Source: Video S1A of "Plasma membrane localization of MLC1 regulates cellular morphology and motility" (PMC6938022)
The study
MLC1 is a membrane protein expressed in astrocytes; mutations in its gene cause a rare childhood brain white-matter disease. The authors express human MLC1, normal or carrying patient mutations (P92S, S280L), fused to GFP in COS-7 cells, and ask whether it has any effect on cell shape and movement.

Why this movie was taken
It is the control of a set of four live-cell movies (GFP alone, normal MLC1-GFP and the two mutants). The COS-7 cells were transiently transfected with GFP alone, without MLC1. GFP (green) marks transfected cells; untransfected cells are not labelled. Single panel. The blue line appears to be the tracked path of one cell; the authors tracked cells manually in ImageJ. Four frames per hour (one every 15 min); the printed clock (apparently h:min) runs from 00:00 to 11:45. No scale bar is shown, and the scale of the movie is not stated.

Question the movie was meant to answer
How does a single COS-7 cell expressing only GFP behave over several hours, in its position and its shape, as a baseline for the MLC1 cells?

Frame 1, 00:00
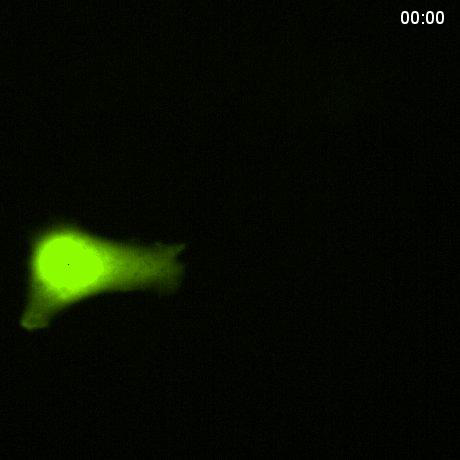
This COS-7 cell, a fibroblast-like monkey kidney cell, carries GFP without MLC1, so it shows what the cell's own cytoskeleton does after transfection. GFP alone is soluble and normally spreads through cytoplasm and nucleus, so its signal reports roughly how thick the cell is at each point, not where membrane or actin lies. Such cells generally crawl by polymerising actin at a protruding edge, anchoring it through integrin adhesions, and using myosin contraction to pull the body along and release the rear. The movie asks how far this machinery moves and reshapes a cell over nearly 12 hours, as the baseline for MLC1 and its mutants.

At the start the cell is attached and already elongated. Its thick body, which probably holds the nucleus, saturates the signal, hiding any internal detail. From it extend a long, broad, thinner arm ending in a ragged edge with a pointed corner, and a shorter foot on the opposite side. The smoothly concave margin between them suggests a cell under tension between two adhesive sites. The broad arm could be a leading protrusion or a tail not yet retracted; one frame cannot decide. No other cell is clearly visible, but unlabelled neighbours could be touching this one.

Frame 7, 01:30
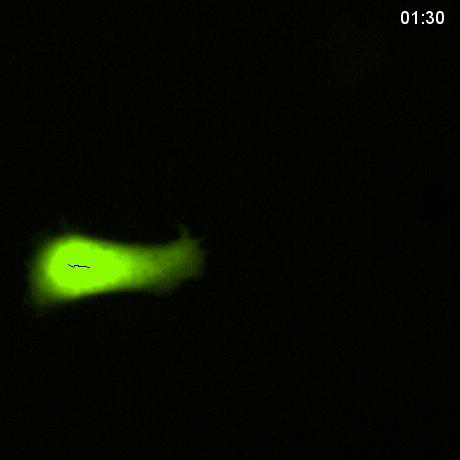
The cell is now crawling toward its broad arm, which settles the earlier question: the arm is the leading protrusion and the short foot is at the rear. For the first half hour the front merely reworks its edge. By 00:45 a bright-rimmed lobe grows from its corner, broadening by 01:00 into a scalloped, ruffling lamella. Because GFP fills cytosol, the bright rim suggests locally thick, folded edge, probably driven by branched actin assembly. The lobe then bends sideways and partly withdraws, leaving thin spikes that could be retraction fibres or filopodia; the rest of the front keeps its advance.

Meanwhile the foot gradually shortens and merges into a thin rear margin, and the thick body stretches forward, with most of the track's gain after 01:00. Front extension before body movement fits traction on new adhesions plus myosin contraction, though neither is labelled. A small ruffle at the rear flank at 00:45 soon disappears, so protrusion is not strictly confined to the front.

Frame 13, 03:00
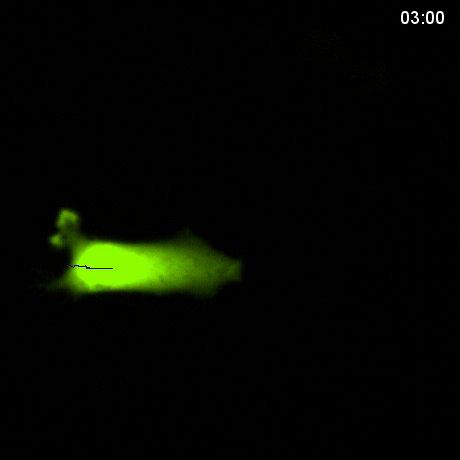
The cell takes a crawling step in which the front extends first, then the rear pulls in and the body surges forward. Until 02:15 the body stays in place while the front explores. By 02:00 it sends out a bright-rimmed lobe from the corner opposite the earlier spikes; this spreads into two thick tips and by 02:30 has flattened into a pointed lamella that keeps most of the ground gained. Unlike the first lobe, this one probably adhered.

The rear is also active: a small knob shows on one rear corner at 01:45, and by 02:00 the foot has pushed out again to a thick, bright tip, beyond where it stood at 01:30. This looks more like brief rear protrusion, perhaps a ruffle, than a passive adhesion being stretched. The foot has begun to withdraw by 02:15, and by 02:30 the rear margin draws in as the thick body makes its largest shift, continuing through 02:45 while the front holds or slips back slightly. Rear withdrawal and body movement overlap at this sampling, which fits contraction pulling both forward, though myosin and adhesions are unseen. A faint strand left behind is probably tail or retraction fibre.

At 03:00 a thick, scalloped lobe projects from the rear flank, where only a spur stood at 02:45. It resembles the front's ruffles, so the rear can still protrude, though blebbing is possible.

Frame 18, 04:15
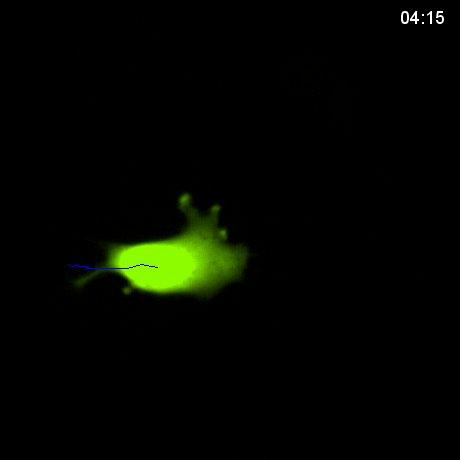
The cell takes another step, and its protrusive activity shifts from the rear flank to the forward half. The rear-flank lobe lengthens on a stalk at 03:15, loses its thick tip by 03:30 and is only a spike by 03:45. That persistence argues against a simple bleb, since blebs usually last a minute or two; probably it was a protrusion that did not hold.

As it withdraws, two new thick-tipped lobes appear at 03:45, one at the front tip and one on the forward flank. The front lobe reaches furthest at 04:00 and has pulled back by 04:15, while the flank lobe broadens into a branched, knob-tipped lamella.

The body moves slowly at first, then fastest after 03:45, as the rear corner narrows to a thin tail. With the front retreating, the cell ends shorter and rounder. This fits release of rear adhesions under myosin contraction, though neither is labelled. The flank lamella could turn the cell, but the track has barely bent so far.

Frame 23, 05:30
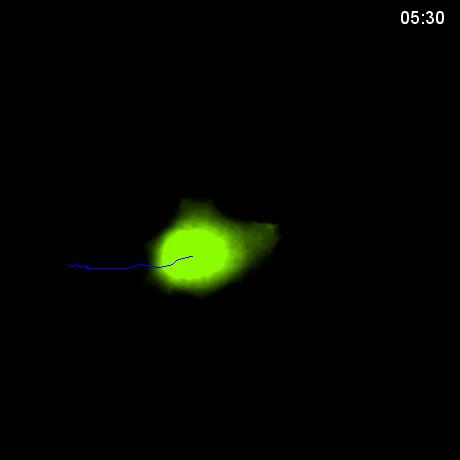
The cell is turning slightly as it takes its next step, with the body drawn between two protrusions that both seem to hold. At 04:30 the front sprouts a small knob from the corner nearest the flank lamella. By 04:45 it has swollen into a bright-rimmed, curled ruffle, and by 05:00 it has flattened into a thin lamella that keeps its ground, as the lobe of 02:30 did. The flank lamella loses its knobs, briefly ruffles again at 05:00, and stays in place while the body advances level with it, so it is probably anchored.

The rear tail shortens steadily and is gone by 05:15. The body advances fairly evenly rather than in a burst, and its path bends toward the flank lamella after 04:45. This supports steering by the new protrusions, probably through traction on their adhesions. Losing the tail leaves the body rounder; because both lamellae stay spread, this looks like tension relaxing rather than detachment or mitotic rounding.

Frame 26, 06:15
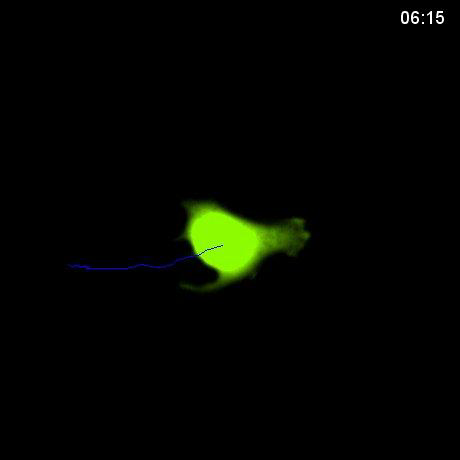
The cell takes a large step by pulling in its rear and pushing out a new front almost together. Little moves until 05:45, when a small knob appears at the front corner. By 06:00 this corner carries a thick, curled lobe, and by 06:15 the lobe has flattened into a broad, scalloped lamella on a narrower neck, gaining ground like the ruffles that held before.

Over the same 15 minutes to 06:00 the rear margin draws in sharply, leaving a thin spike, and the thick body already moves forward. By 06:15 it has moved further still, its largest gain so far, as the rear keeps coming in. With both ends active at once, rear release and contraction fit, but the front may contribute traction too. The brightly filled part of the cell shrinks by nearly a fifth over this half hour, so the cell is losing spread area as it steps.

Release is uneven: the rear edge curves inward between the flank lamella and a new, curved tail on the opposite side, both probably still attached. The flank lamella has hardly moved while the body passes it, so it has become a trailing anchor. It may have helped start the turn, but it now more likely resists than pulls, and the new front probably supplies the forward traction.

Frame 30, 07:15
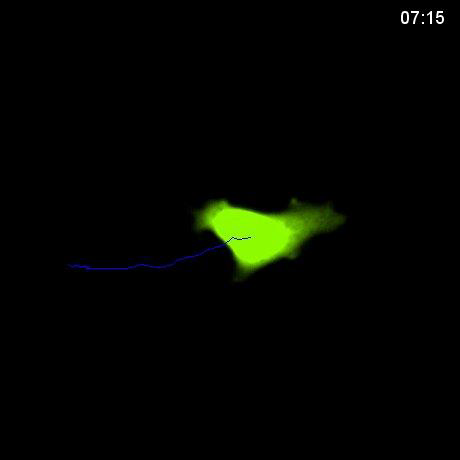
The cell releases its two rear attachments one after the other while building a new front. The curved tail goes first: it shortens and thickens by 06:30 and is almost absorbed by 06:45. The old flank lamella holds its position until 07:00, supporting its role as a trailing anchor, and only then draws in. The body creeps forward and slightly toward that anchor until 06:45, as expected if one side had lost its resistance. Its largest gain comes by 07:15, as the anchor yields and the path straightens. The thick, knobbed rear corner left then could be bunched, retracting cytoplasm or a new ruffle.

At the front, a corner knob at 06:30 becomes a narrow, thick lobe, spreads into a scalloped ruffle by 07:00, and flattens by 07:15 into a pointed lamella that keeps its ground. This repeats the earlier sequence, probably actin-driven ruffling followed by adhesion. With its front anchored, the body has stretched from round to wedge-shaped, which suggests renewed tension.

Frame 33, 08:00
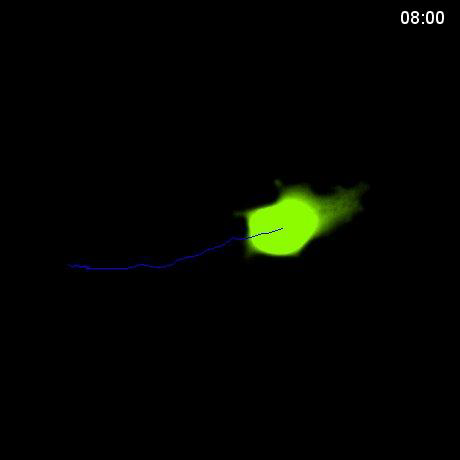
The cell completes another step: it pulls in both rear corners and builds a new front angled toward the same flank that earlier carried the anchored lamella. Until 07:30 the body advances while the front tip holds its place. The knobbed rear corner smooths to a taper and then withdraws, which favours retracting cytoplasm over a new ruffle.

At 07:45 the body slows but does not stop, although that rear corner has shortened sharply. Protrusion surges instead: a scalloped lobe grows from the flank where a small knob had stood, and two thick-tipped lobes extend the front. By 08:00 the front lobes have flattened into a pointed lamella that keeps its ground. The flank lobe is now a low, broad margin with a thin knobbed strand beside it, perhaps a partly withdrawn remnant.

The largest body gain comes last, as both rear corners shrink to thin remnants and the cell rounds, consistent with contraction after release. The body keeps its earlier heading through this interval, so the new flank protrusions have not yet visibly steered it.

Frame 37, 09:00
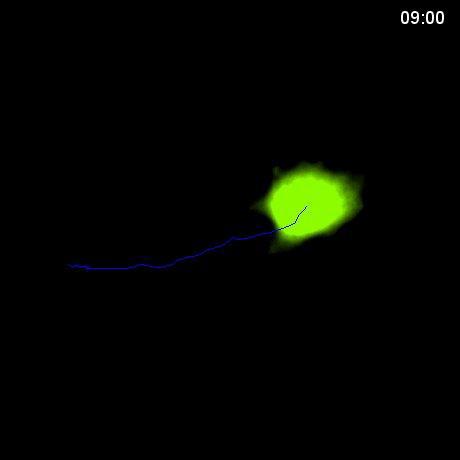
The cell turns toward the flank where it was protruding, by roughly 30 degrees, then slows as it loses its single dominant front. By 08:15 the thick body is already shifting that way as the flank margin broadens, although the tracked path still follows nearly the old line and swings only by 08:30. At 08:30 the flank carries a faint, broad-tipped extension. Its weak GFP signal suggests a very thin sheet. It fades to a nearly isolated patch by 08:45 and is gone by 09:00, so it may have adhered poorly; the display cuts faint signal to black, however, so thinning alone could hide it. Because the body turned before the extension appeared, it may have prolonged the turn but probably did not start it. The front tip also shifted toward that flank and could have contributed.

The front narrows to a curved point that roughly holds its place while the body moves up behind it, then draws in slightly by 09:00. Two knob-tipped spikes appear on the rear flank at 08:45 and then shrink, while the rear corner stays put and stretches into a short tail, probably a persisting adhesion. The cell ends rounder, with short, scalloped margins on several sides and the smallest body gain of the hour. Opposing tractions could explain this slowing, though adhesions are unseen.

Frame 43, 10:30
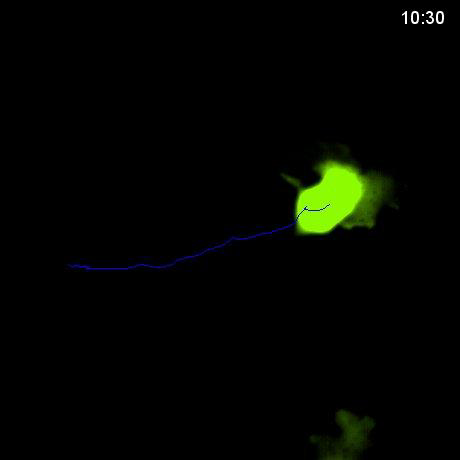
The cell stalls, then repolarises and resumes crawling on a new, broad front. Until 09:30 the track hardly grows, while the rear-flank knob swells into a lobe and the front narrows to a curved horn. By 09:45 both are drawn to points with a concave margin between them. This supports the earlier idea of opposing tractions, with contraction between two adhesive sites.

The flank lobe then gives way, thinning to a strand by 10:00 and shortening afterward, probably as a retraction fibre. The rear corner also smooths, and the body moves steadily, back toward its original heading, so the sharp turn was not sustained.

From a small frill at 10:00, the front spreads a broad sheet by 10:15. Its weak GFP suggests a thin lamella, and unlike the 08:30 extension it stays joined to the body and grows. The body elongates as ruffles appear beside the former horn.

A second, dimmer transfected cell enters the field from 09:45, too distant for visible contact.

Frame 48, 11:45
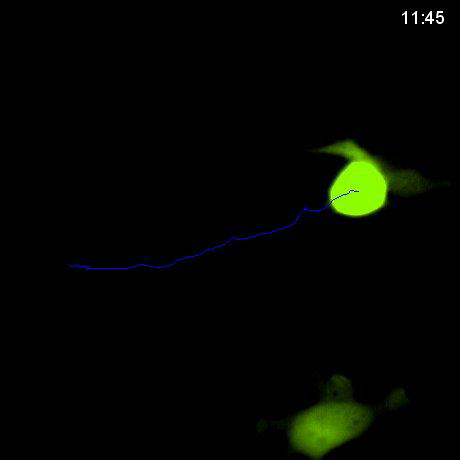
The cell replaces its broad front with two diverging arms as its body rounds and keeps advancing. By 10:45 the rear strand has shrunk to almost nothing, and by 11:00 the rear corner has tapered in; the body advances steadily meanwhile, consistent with release and contraction. Knobbed protrusions extend from one flank by 11:00, then withdraw, and that side is smooth by 11:45. The broad sheet shrinks with them, so it did not last as the front.

The opposite flank's frill grows into a lobe by 11:15, then narrows and bends rearward, probably a trailing anchor. A faint, thin extension lengthens ahead from 11:15. The body slows until 11:30, then makes its largest gain of the interval toward it as the rear edge also comes forward, suggesting renewed traction, contraction, or both. The brightly filled area falls by about a fifth as the cell rounds. The retained arms favour contraction over mitotic rounding, and no division is seen here.

This GFP-only cell now lies between five and six rounded-body widths from its start, along a fairly direct path despite repeated shape changes. The second cell moves further into view with its own knobbed protrusions, so this behaviour is not unique to the tracked cell.

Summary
A COS-7 cell crawls by extending an edge, anchoring it, contracting and releasing its rear. Soluble GFP reports only cell shape and rough thickness, so actin, adhesions and myosin are inferred here. The cell starts elongated (00:00), and by 01:30 its broad arm proves to be the front. It then moves in repeated steps. Thick ruffles form at the front, and some flatten into lamellae that keep their ground (02:30, 05:00, 06:15, 07:15, 08:00), while others withdraw. The rear can also protrude (02:00, 03:00). The body's larger gains come as rear margins or tails draw in (02:30 to 02:45, 04:00 to 04:15, 06:00 to 06:15, 07:15, 08:00), consistent with rear release and contraction. The body's path bends toward flank protrusions after 04:45 and more strongly by 08:15. Around 09:00 to 09:30 the cell has short margins on several sides and nearly stalls. It resumes, with a broad sheet by 10:15, and is rounded with two diverging arms at 11:45. The recording continues to 13:45: the cell stays round without dividing, turns aside, moves only about half a body width further, and spreads a new lamella toward its former rear.

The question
For this one cell the movie answers the question clearly; as a baseline for GFP-only cells, it answers only partly. The cell moves between five and six rounded-body widths by 11:45, along a track whose net length is about nine-tenths of its path. Net movement is about 1.6 times faster between 04:15 and 09:00 than before or after. Its shape changes throughout: elongated at 00:00, branched at 04:15, tailed at 06:15, compact at 09:00, and round with two arms at 11:45. The brightly filled area falls by nearly half over this time, so the cell becomes less spread, though bleaching and the darkening display could add to this. Thus a cell without added MLC1 already protrudes and migrates. In the companion movies the tracked normal-MLC1 cell stays near its start while the P92S cell travels, but one tracked cell each cannot show an effect of MLC1. The movie cannot give absolute speed without a scale, or variation between cells. Faint signal is cut to black after the first hours, hiding thin protrusions, and unlabelled neighbours are invisible.

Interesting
1. The cell recovers roughly its earlier heading after the 09:00 stall. This could reflect a lasting internal polarity axis, or guidance by unseen neighbours or substrate. The recovery is clear, but the later turn after 12:00 shows that any such axis is not permanent. Phase contrast with a Golgi or centrosome marker, using isolated cells on uniform substrate, would help separate these.

2. Rear release may limit speed more than front extension does. All ten of the largest body gains up to 11:45 coincide with above-median rear advance, and rear advance also predicts the next interval's body movement, whereas front extension shows no link in the same interval and only a weak one in the next. I am moderately confident, since rear and body belong to one outline and 15-minute sampling blurs the order. Faster imaging with paxillin and LifeAct markers, traction force microscopy and mild ROCK inhibition could test it.

3. The second, dimmer cell contains small dark, GFP-excluded spots at 11:45. They could be vacuoles or large endosomes, perhaps from transfection stress. I am fairly sure of the spots but unsure of their identity, and saturation would hide any in the tracked cell's body. Lower exposure with dextran uptake and LAMP1 labelling, compared with untransfected cells, would show whether transfection matters.

